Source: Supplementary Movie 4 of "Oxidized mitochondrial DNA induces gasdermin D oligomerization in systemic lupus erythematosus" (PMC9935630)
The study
The authors use neutrophils from patients and lupus-model mice, and live kidney imaging in those mice, to study neutrophil death, DNA outside cells and the pore-forming protein gasdermin D.

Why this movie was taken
It is part of the live imaging of neutrophils in the kidneys of lupus mice. It is a two-photon recording of glomeruli in an anaesthetised Ms4a3-tdTomato mouse 7 months after pristane, an oil that induces lupus-like disease. Red is tdTomato, a granulocyte-monocyte progenitor lineage reporter that labels almost all neutrophils. Green is Sytox Green, injected to label DNA; it does not enter cells with intact membranes. White/grey is Qtracker 655, injected to show blood vessels. Both dyes were given intravenously 10 min before imaging. Single panel after an opening text card. In most experiments z-stacks of about 20 µm (5 µm steps) were taken every 30 s; the interval for this movie is not stated separately. A clock is printed at lower right (1:37:13 in the last frame). Scale bar 20 µm.

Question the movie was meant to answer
How do the tdTomato-labelled cells and the Sytox Green signal behave over time in the glomeruli of a lupus mouse, and is there any relation between them?

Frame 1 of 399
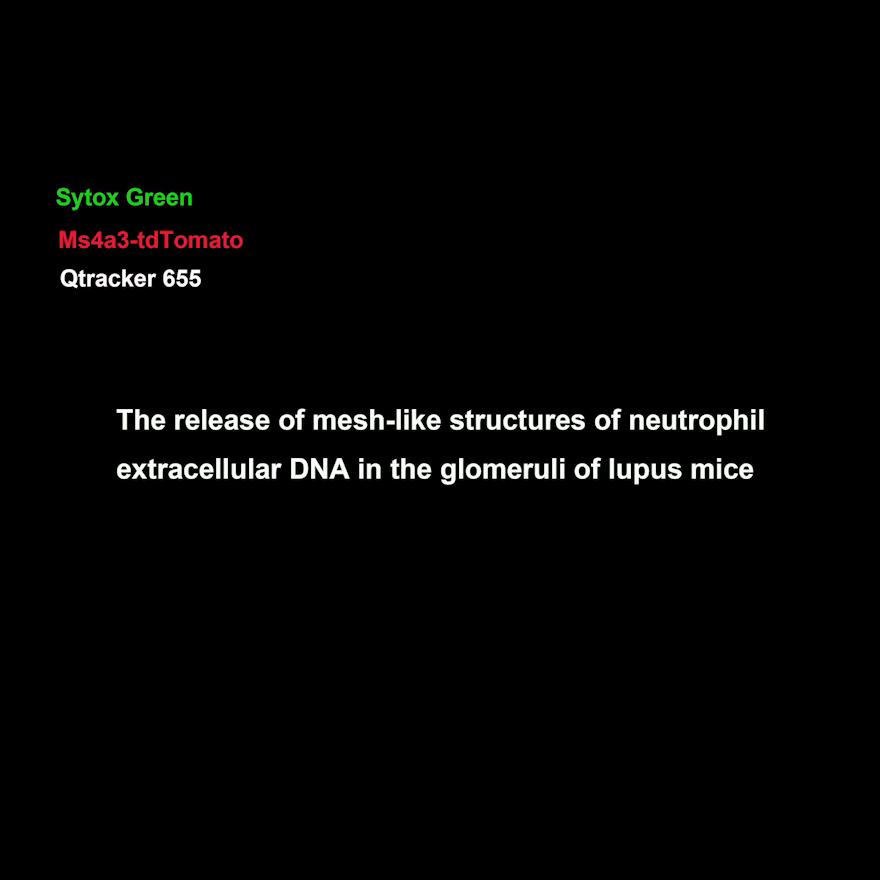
The system is the glomerulus, the kidney's filter: a tuft of capillaries whose fenestrated endothelium, basement membrane and podocytes pass water and small solutes into Bowman's space while holding back cells and large proteins. Neutrophils normally patrol these narrow capillaries, some pausing on the wall for minutes before moving on. In pristane-induced lupus, known from other work to bring autoantibodies and glomerular immune complexes, Fc receptors and complement can hold neutrophils longer and activate them. A dying neutrophil may then rupture its membrane, in some settings through gasdermin D pores, and spill chromatin that can injure endothelium and feed autoimmunity.

Three reporters separate these steps. Ms4a3-tdTomato marks nearly all neutrophils, but also monocyte-lineage cells, so a labelled cell is only probably a neutrophil. Qtracker outlines perfused capillary lumens. Sytox Green reports DNA it can reach, either free or inside a cell with a leaky membrane; shape, spread and timing relative to a tdTomato cell must tell these apart.

No tissue is visible yet, only the opening card, so the state of the glomeruli is unknown. Its wording, mesh-like neutrophil DNA release, is the authors' reading, to be tested against whether Sytox signal arises from tdTomato cells or merely lies beside them.

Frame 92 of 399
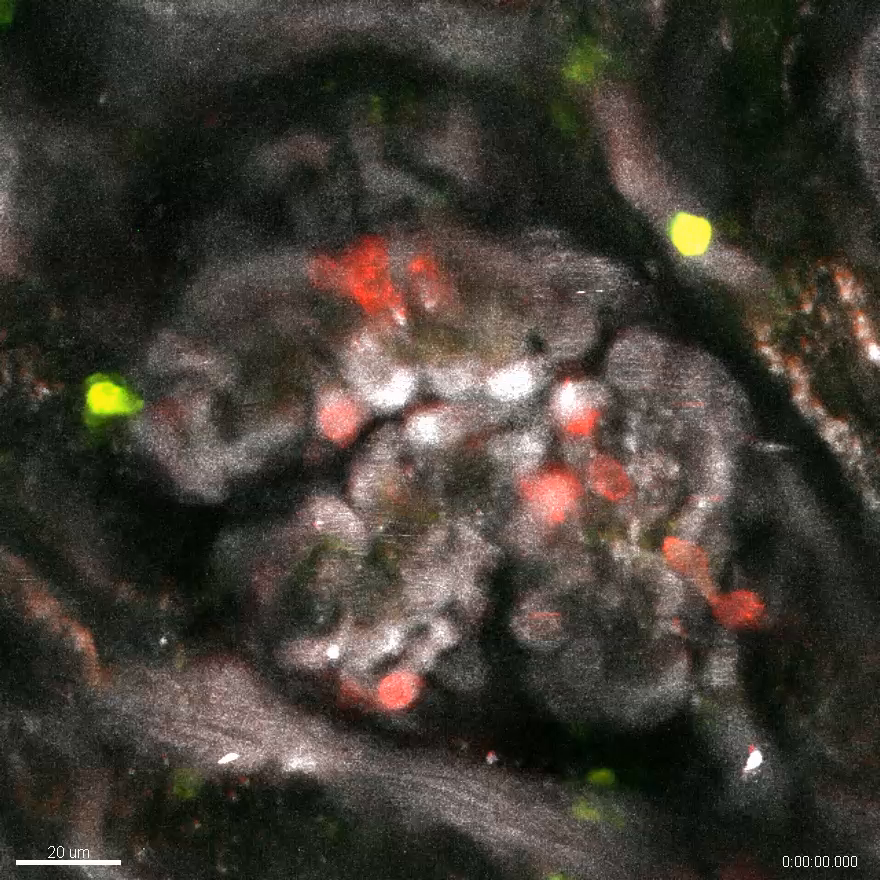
At the start of imaging, the glomerulus is perfused and already holds about ten tdTomato cells, probably mostly neutrophils. Qtracker fills the lobed capillary loops, with Bowman's space dark around them, so there is no gross leak of the tracer into the urinary space. Short streaks within loops probably come from cells or particles moving too fast to be scanned, meaning blood still flows past the slower cells. Most tdTomato cells are rounded and roughly 8–10 µm across. One pair at the tuft edge is joined by a narrow neck, perhaps a single cell squeezing along a capillary, and an irregular patch in the upper tuft may be several clustered cells.

These cells lack strong Sytox signal, so their membranes are probably intact. The two bright Sytox bodies lie at the tuft margin and beside a vessel outside it. They are compact and cell-sized, fitting leaky dead cells better than a DNA mesh. Their tdTomato-channel overlap suggests myeloid origin, though spillover from such bright signal could mimic it. Whether the cells are arrested needs later frames.

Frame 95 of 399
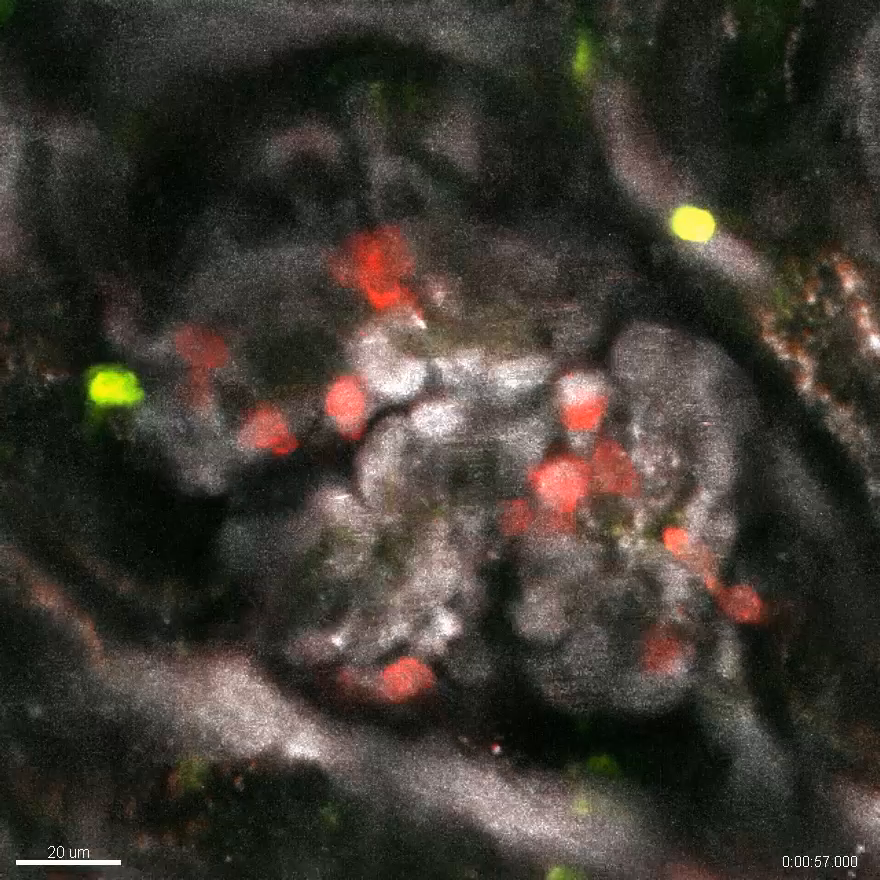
The glomerulus now shows two neutrophil behaviours side by side: retention and rapid transit. Most of the original tdTomato cells keep their places for 57 s, including the upper cluster, the cell at the cleft between lobes and the cell at the lower tuft margin, so they are probably adherent or wedged in capillaries. Other labelled cells come and go: one appears in the central loops at 19 s and is gone by 38 s, and another flanks the upper right of the tuft only at 38 s. Two cells that arrive in the left lobe by 38 s are still there at 57 s, probably newly slowed, though a small focus shift could also reveal cells. Flow streaks persist, so retention has not stopped perfusion.

A minute's stay does not distinguish lupus-driven arrest from normal glomerular patrolling. The Sytox bodies remain compact, and no retained tdTomato cell clearly gains Sytox, giving no evidence yet of membrane rupture or DNA release.

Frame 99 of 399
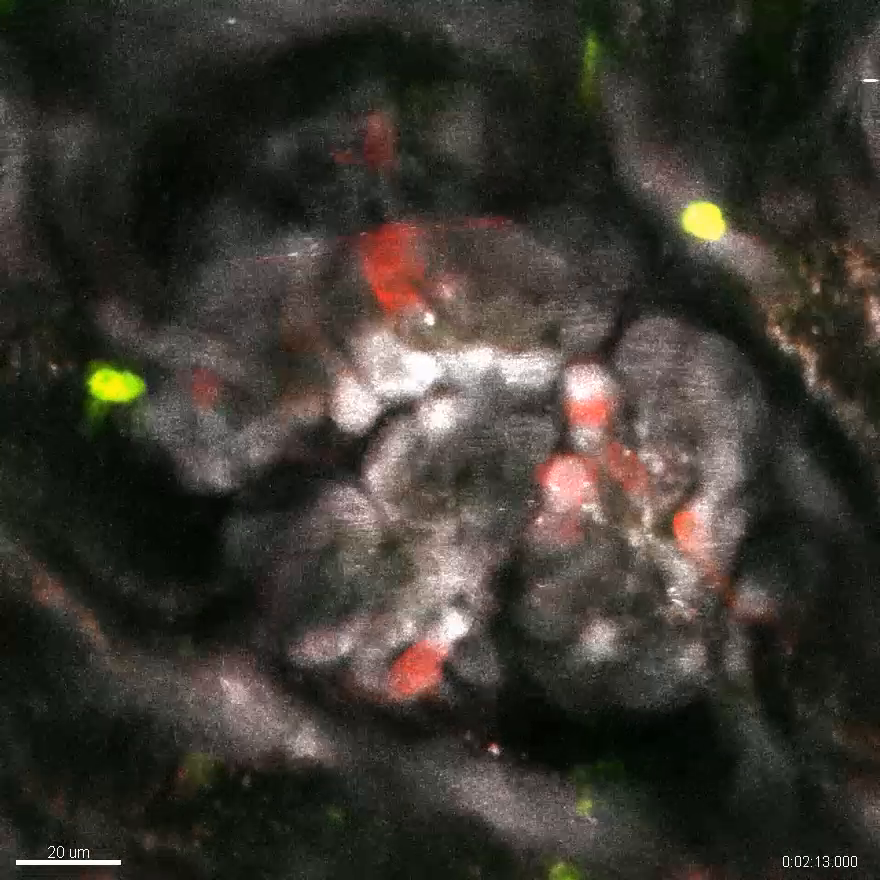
Intravascular neutrophils are turning over while a smaller group holds fast, so retention here is partly reversible. The tdTomato cell at the cleft, which I had counted among the retained cells, leaves between 57 s and 1:16, and Qtracker immediately fills the round space it occupied. It was therefore inside a capillary, and plasma re-entered once it moved on. The left-lobe arrivals and the lower-right cell also move off or fade, while others pass through, one caught only at 1:35 near the upper right.

The upper cluster, the right-central cells and the lower-margin cell stay for the whole 2:13, probably adherent or wedged. In the necked pair, the outer body shrinks as the inner one enlarges. This supports one cell pulling itself through a narrow segment, although departure of a second cell is possible.

No Sytox signal remains at the vacated sites, and the staying cells gain none, so departure looks like detachment rather than lysis. The two Sytox bodies stay compact and in place.

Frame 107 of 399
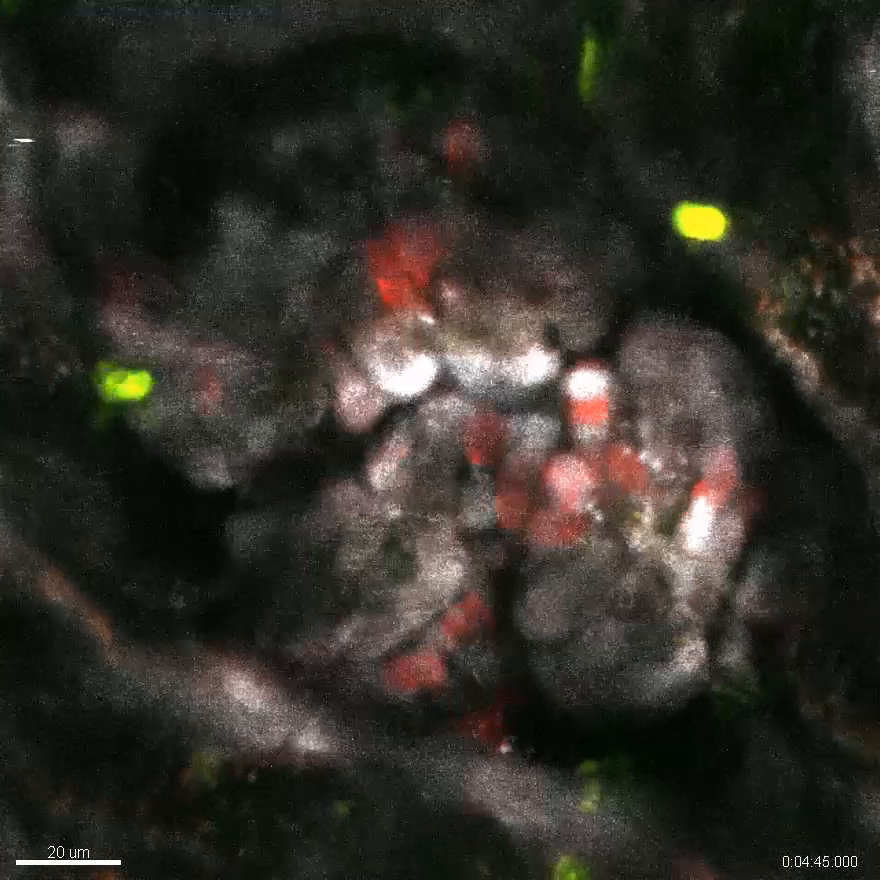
The glomerulus is holding more neutrophils while some of those already inside crawl. The tdTomato cell along the right-hand loop elongates and moves about 10 µm along it in 2.5 minutes. Qtracker brightens where the cell had been, so it is probably migrating on the endothelium, far slower than the cell caught as a streak at 2:32. The lower-margin cell, which I called retained, stretches along its capillary from about 3:10 and is two bodies by 4:45, so it was probably deforming through the lumen or was two cells all along.

At 4:45, several rounded tdTomato cells appear together in the central loops. Fine flow streaks are also weaker, and Qtracker pools brightly beside the cell plugging the upper right-central loop. Together these suggest local slowing or partial plugging, with plasma trapped beside wedged cells, though dimmer upper loops mean a focus shift could contribute.

No tdTomato cell gains Sytox, and the two Sytox bodies stay compact, so accumulation and crawling proceed without visible lysis.

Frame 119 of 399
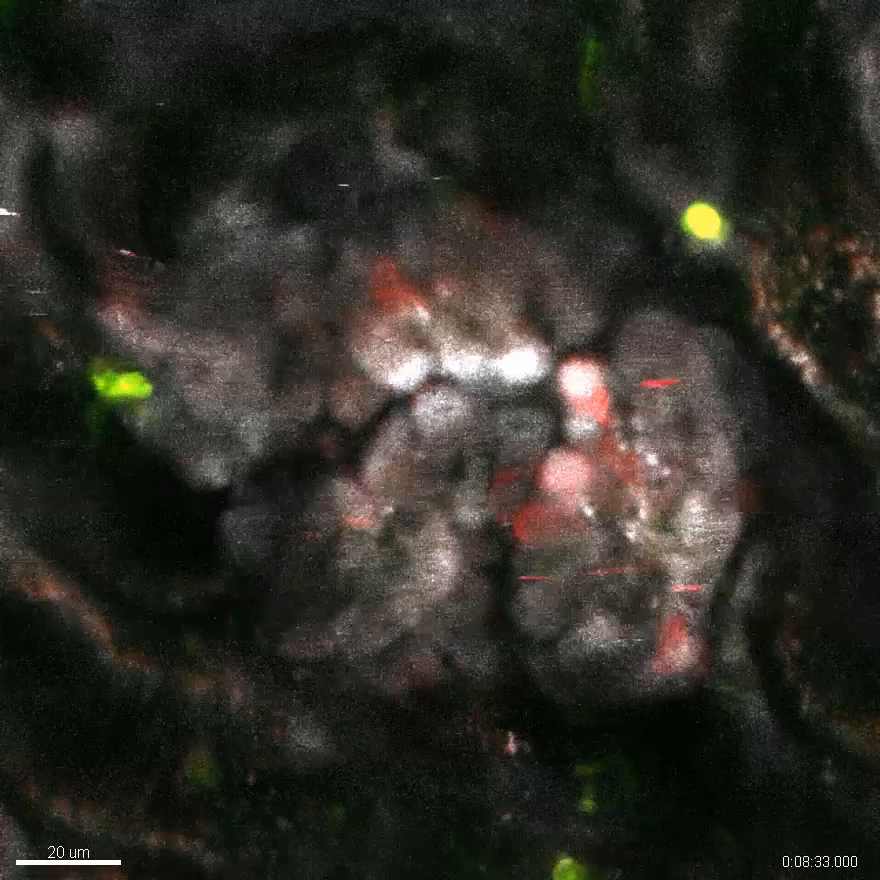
The glomerulus sheds much of its neutrophil load in under four minutes, so the gathering at 4:45 was largely reversible. Two central tdTomato cells and the right-hand crawler leave by about 6:00, and the upper cluster shrinks to one main body. The lower-margin cell stretches along the lobe edge, shortens into a spindle by 7:17, then extends the other way and is gone by 8:33. This stretching and shortening fits active crawling in a capillary, though the dimmer vessel below the tuft suggests a focus change may hide some cells.

Three central cells and the plugging cell remain. The plug still sits against bright Qtracker, probably held plasma, and now extends down its loop. A tdTomato cell appears low in the right lobe only at 8:33, too late to say whether it is lodging or passing. Streaks of fast tdTomato cells at 7:17 and 8:33 show that flow continues beside the plug, so the slowing I suggested was at most local.

Neither remaining nor vacated sites gain Sytox, and the two Sytox bodies stay compact: still no visible lysis.

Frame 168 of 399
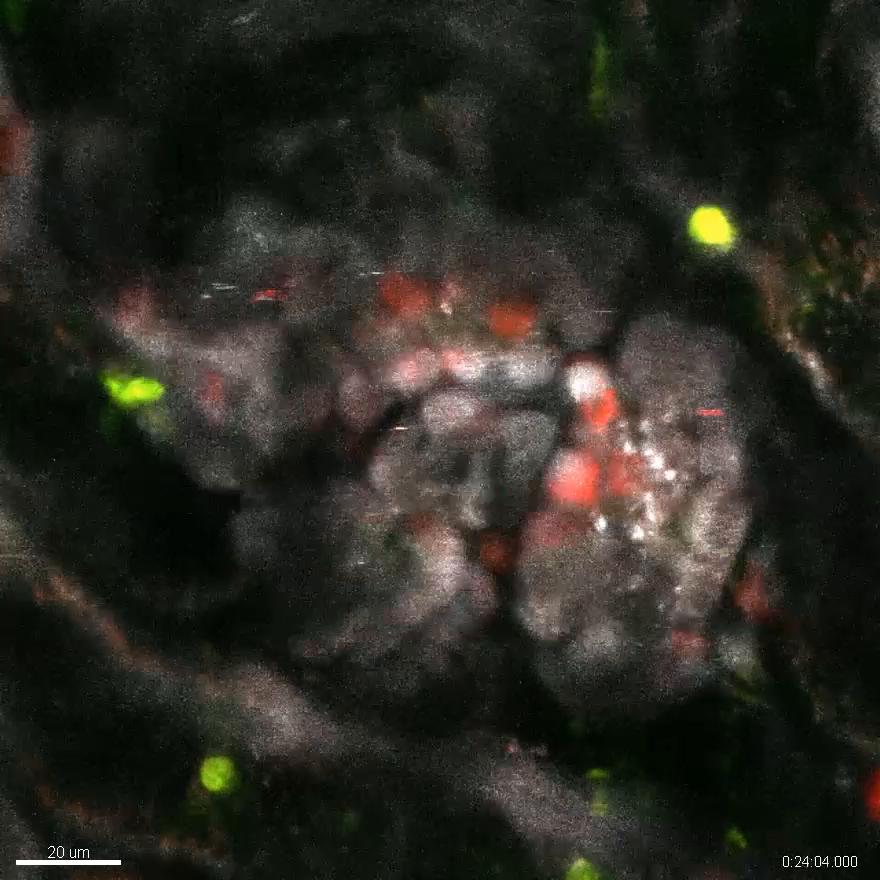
The glomerulus now separates into a few long-held sites and a turnover of brief visitors. The plugging cell, the rounded central cell and the irregular one beside it keep essentially the same places for another 15 minutes, probably adherent or wedged, though replacement is possible. In uninflamed mouse glomeruli adherent neutrophils stay about 3.5 minutes and monocytes about 17 (PMC10909409), so these may be lupus-retained neutrophils or labelled monocytes. Elsewhere cells come and go: a compact cell low in the right lobe becomes a stretched hook at 13:37 and is gone by 14:15, and the left-central loop is occupied at 16:09, empty at 17:06 and occupied again from 18:22 to 19:19, so it receives serial visits.

The Qtracker pool in the upper arching loop stays bright until 23:26 and dims by about a quarter only in the last 40 s, as tdTomato signal appears there, probably a cell displacing plasma. Bright Qtracker puncta, now more numerous in the right lobe, may be trapped aggregates or tracker taken up by cells.

Below the tuft, outside the glomerulus, a round body about 7 µm across, faint since the start, brightens more than fivefold in Sytox while keeping its outline. Slow membrane failure fits this better than focus drift. The retained glomerular cells stay Sytox-negative.

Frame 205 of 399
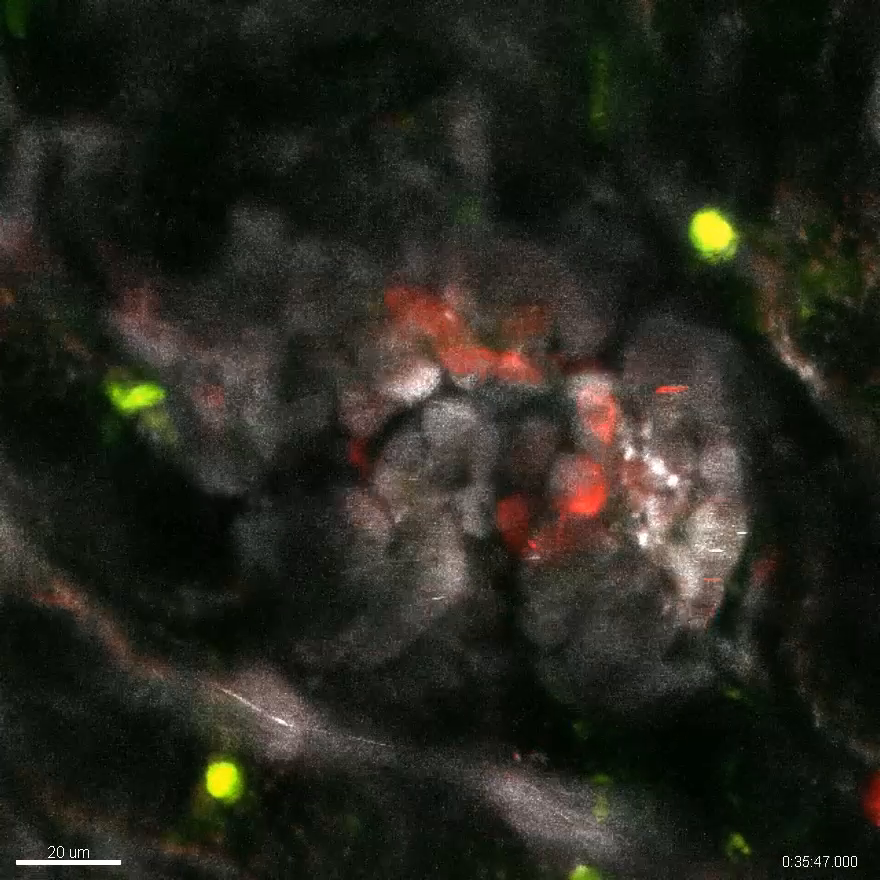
The retained cells remodel the upper arching capillary without visibly rupturing. Qtracker there recovers by 25:01, about a minute after it dimmed, and forms a continuous, intense segment by 33:53. It is probably slow plasma, brighter because red cells are excluded between wedged cells. From 34:31 tdTomato cells fill most of the arch, and its Qtracker falls by more than half by 35:47, as if cells from the upper cluster had moved in and displaced the plasma.

The plugging and rounded central cells persist but change shape, and a cell in the cleft lines up with the irregular one. Meanwhile cells in the left-central loops at 33:15 are gone by 33:53, so neighbouring capillaries remain passable.

Below the tuft, the round Sytox body reaches near-full brightness by about 30 minutes, and a faint Sytox fringe begins to spread beside it. Its tdTomato-channel signal is a nearly constant fraction of its Sytox, as at the left-hand body, so spillover explains the overlap without a myeloid origin. A Sytox patch on the tubule side of the vessel by the right-hand body is also starting to brighten. A faint patch above the upper cluster is too weak to call DNA release.

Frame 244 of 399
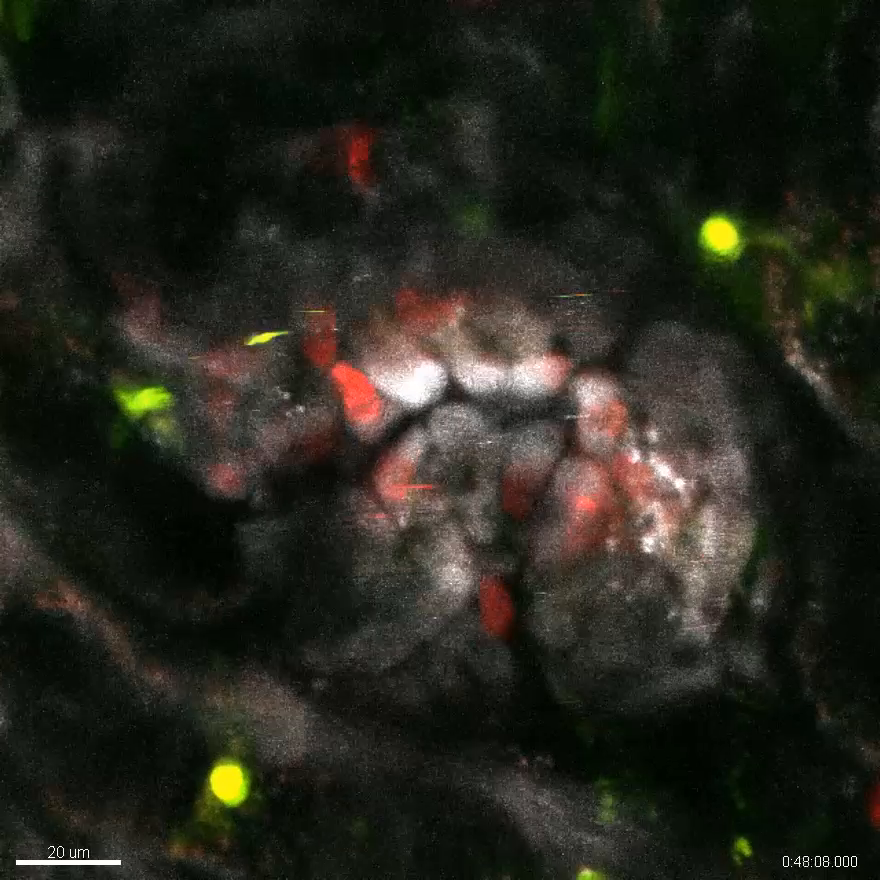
Extended Sytox signal begins to emerge outside the tuft while neutrophils keep exchanging inside it. From about 40 minutes a faint strand becomes visible between the compact right-hand body and the patch on the tubule side of the same vessel, and by 45:36 Sytox also lines the vessel's other side. The surrounding Qtracker anatomy stays in register, so steady focus drift is an unlikely cause. DNA spreading along the vessel, or dye slowly reaching DNA already there, would both fit. The fringe of the body below the tuft also widens.

The cells that packed the upper arch prove mobile: two rounded bodies by 36:25, one by 42:07, which shifts to the loop above by 44:58 and is gone by 45:55. Qtracker then fills almost the whole arch, supporting exchange of cells for plasma in one lumen. A tdTomato cell in the left-central loop stays from 38:38 to 48:08. The rounded central cell becomes dimmer and more diffuse without gaining Sytox, so defocus or reshaping is likelier than rupture.

At 48:08 a tapered Sytox body, about 7 µm long, appears beside tdTomato cells at the tuft's left. It carries more tdTomato signal than spillover elsewhere predicts, so it is probably a leaky myeloid cell or fragment caught moving.

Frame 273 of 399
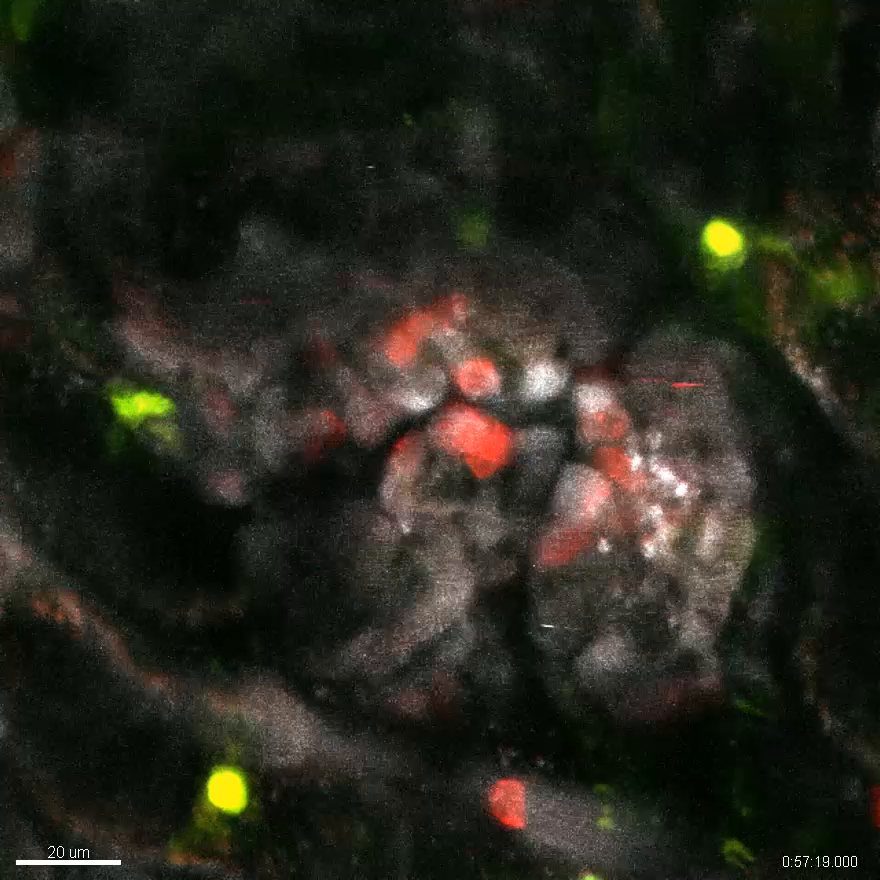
Sytox signal keeps spreading beside the right-hand vessel, while retained neutrophils redistribute through still-perfused glomerular capillaries without visible rupture. By 49 minutes the strand joins the compact body, the two together spanning about 17 µm, and it goes on brightening to 57:19. Its parts brighten in place rather than lengthening outward from the body, which fits staining or accumulation along an existing path at least as well as a thread being expelled. The fringe of the body below the tuft grows too.

In the upper arch, tdTomato cells collect at the left end around 51:18 and have left by 55:44. By 57:19 a rounded cell sits mid-arch, interrupting the bright Qtracker segment, so cells and plasma still exchange there. Two tdTomato bodies in the central loop just below at 55:44 form one larger, angular mass by 57:19, either packed together or reshaping.

The right-central occupant shifts to the lower end of its loop while Qtracker fills above it, fitting slow crawling or wedging rather than a fixed plug. Cells in the cleft file toward the lower margin by 49:43, where one holds until about 53:31. A tdTomato cell also holds in the vessel below from 52:53.

The tapered Sytox body is gone by 48:27, supporting transit. Retained cells remain Sytox-negative.

